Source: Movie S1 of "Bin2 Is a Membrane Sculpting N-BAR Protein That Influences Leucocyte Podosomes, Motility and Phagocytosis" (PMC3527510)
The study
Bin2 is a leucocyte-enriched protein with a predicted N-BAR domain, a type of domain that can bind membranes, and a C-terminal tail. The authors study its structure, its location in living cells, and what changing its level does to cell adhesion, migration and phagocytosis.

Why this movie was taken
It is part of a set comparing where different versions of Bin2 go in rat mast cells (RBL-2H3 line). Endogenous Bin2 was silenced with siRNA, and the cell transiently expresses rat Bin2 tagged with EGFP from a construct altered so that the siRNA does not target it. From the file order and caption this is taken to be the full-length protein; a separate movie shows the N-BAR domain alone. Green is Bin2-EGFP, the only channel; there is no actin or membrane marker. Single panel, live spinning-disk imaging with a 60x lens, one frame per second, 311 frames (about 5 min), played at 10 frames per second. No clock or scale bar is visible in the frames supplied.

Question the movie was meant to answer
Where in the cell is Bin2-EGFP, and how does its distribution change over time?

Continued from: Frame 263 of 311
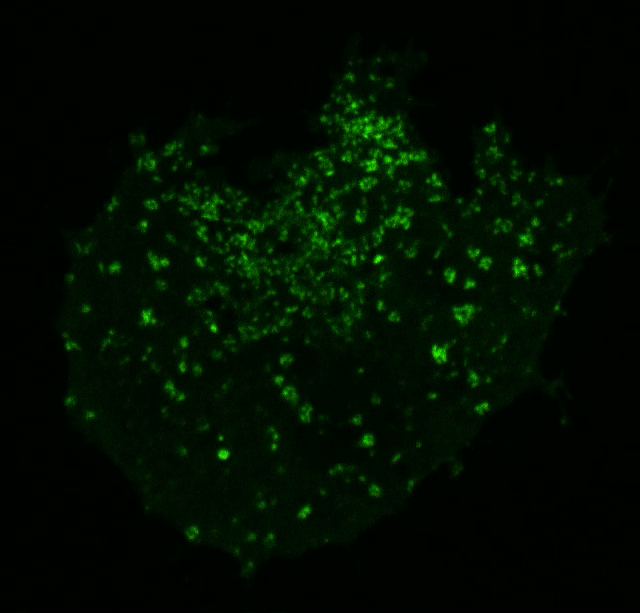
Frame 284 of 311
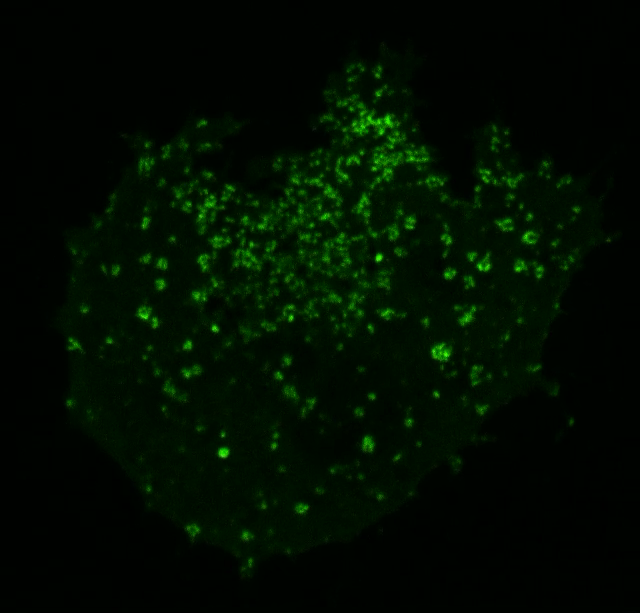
Bin2 is lining the border of a newly cleared patch and closing over an old one. At the crowded region's edge near the lobe's base, spots thin out and a curved, beaded chain forms along the clearing between frames 273 and 281. It is already breaking up by frame 284. Bin2 may have coated the rim of a membrane fold or a shifting compartment, though spots pushed aside could look similar. The most obvious earlier gap among the fine spots lasts until about frame 277, then largely fills, so whatever excluded Bin2 there was temporary. The compact spot at the region's border stays bright and almost in place, as it has for over half a minute since brightening, which suits a stable vesicle or cluster.

The thin rod by the flank shortens further yet remains, while the second rod that met it condenses into a bright bead, so the pair becomes a short beaded line. Small rings and arcs gather toward the lobe's tip. On the flank, a lobed cluster opens into a clear ring, a compact one rounds into a rosette, and the triangular site loses its outline. Several sites below the region fade or fragment. These opposite changes, without general spreading, still favour local exchange around podosome-like cores.

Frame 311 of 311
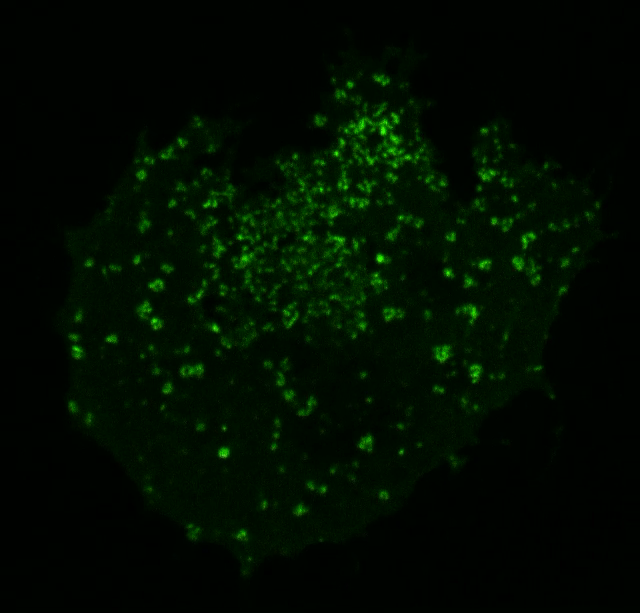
Bin2 is briefly excluded from a strip of the crowded region, then returns. A dark diagonal slit opens there by about frame 297, is clearest near frame 302 beneath a band of fine, hazy spots, and is largely filled by frame 311. A membrane fold or an organelle pressing near the cortex could do this, as could a local focus shift. At the lobe's base, a dense Bin2 cluster tightens until about frame 297, then loosens into an open mesh. The compact spot at the region's border has now stayed in place for about 100 seconds since it was first distinct, favouring a stable vesicle or cluster over a passing alignment.

In the periphery, a short rod near the lower margin, traceable since the start, rounds up into a compact spot by about frame 295, as a tubule contracting into a vesicle might, although a rod turning end-on would look alike. Bin2 resolves a pair of sites into adjoining rings and opens a flank ring into a hook, while small sites appear near the lower margin and others fade. Across five minutes, Bin2 thus cycles on anchored, podosome-like sites and faster-changing fine assemblies without general spreading. Their identity still needs actin and membrane markers.

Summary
Bin2 exchanges between a weak, diffuse pool, probably cytosolic, and discrete assemblies that it builds and dismantles locally. Its N-BAR domain suggests membrane binding, but the movie does not show what it binds. Two populations coexist throughout. In the spread periphery, Bin2 forms rings and rosettes that stay nearly in place while their coats open, fill, split or link over several to tens of seconds, as at 50–66, 99 and 216–225 s. Some positions stay occupied for minutes, but many sites present at the start have gone or been replaced by the end. In the crowded region and its lobe, finer spots regroup within seconds into chains, meshes and rods, and dark gaps open and close at several times, most clearly after about 242 s. After 10 s the pattern's correlation with itself is about 0.6 in the crowded region but about 0.9 in the periphery. The sparse periphery also holds isolated short rods, several lasting minutes. Neighbouring sites change in opposite directions, favouring local control. The cell stays spread, with only small changes at its margin. Anchored rings suit podosomes; vesicles or macropinosomes remain possible.

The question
The movie answers the descriptive question clearly for this one cell: Bin2-EGFP concentrates in peripheral rings and rosettes and in a crowded field of fine spots, over a weak diffuse pool, without continuously lining the plasma membrane. Frames 1, 66, 150, 225 and 311 show this layout persisting while its members change. The intervening frames show coat remodelling in place (50–66, 216–225) and brief linear arrays (141–150, 184–187). It answers only partly what Bin2 is bound to, because there is no actin or membrane marker and focus shifts can mimic loss. By itself it cannot show which domain directs this localisation, or whether expression level affects it. In the companion movie, the N-BAR domain alone still forms rings, as well as longer rods, so it appears sufficient for ring targeting there.

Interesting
1. Neighbouring rings open and fill independently. Bin2 may exchange around a podosome core; in fibroblasts the related BIN1 marks membrane invaginated around such cores [PMC7070051]. I am confident of the changes, less so of the core. Image Bin2 with Lifeact and vinculin, bleach single rings, and use TIRF or dextran uptake to separate adhesions from macropinosomes.

2. Rods differ in lifetime. Those in the crowded region last seconds to about 20 s. Isolated rods persist: two near the flank margin last over two minutes, another near the flank at least 80 s (about 206–290 s), and one near the lower margin can be traced from the start until it rounds up near 295 s. They could be coated tubules, perhaps promoted by overexpression, since BIN1 overexpression tubulates membrane [PMC3995651]. In the N-BAR-only movie, rods grow longer and rings change more slowly, so the C-terminal tail may limit tubulation or speed turnover, though expression may differ. I am sure of the lifetimes, unsure of the cause. Test with a membrane dye, correlative electron microscopy and matched expression.

3. One very bright peripheral spot persists throughout, shifting only slightly; it dims by about a third by 145 s and partly recovers. Two more compact spots, at opposite borders of the crowded region, become distinct near 195–210 s and last to the end, one having formed from a short rod. They could be long-lived vesicles, granules or aggregates. Persistence is secure; identity is not. Test with photobleaching and granule or endosome markers.

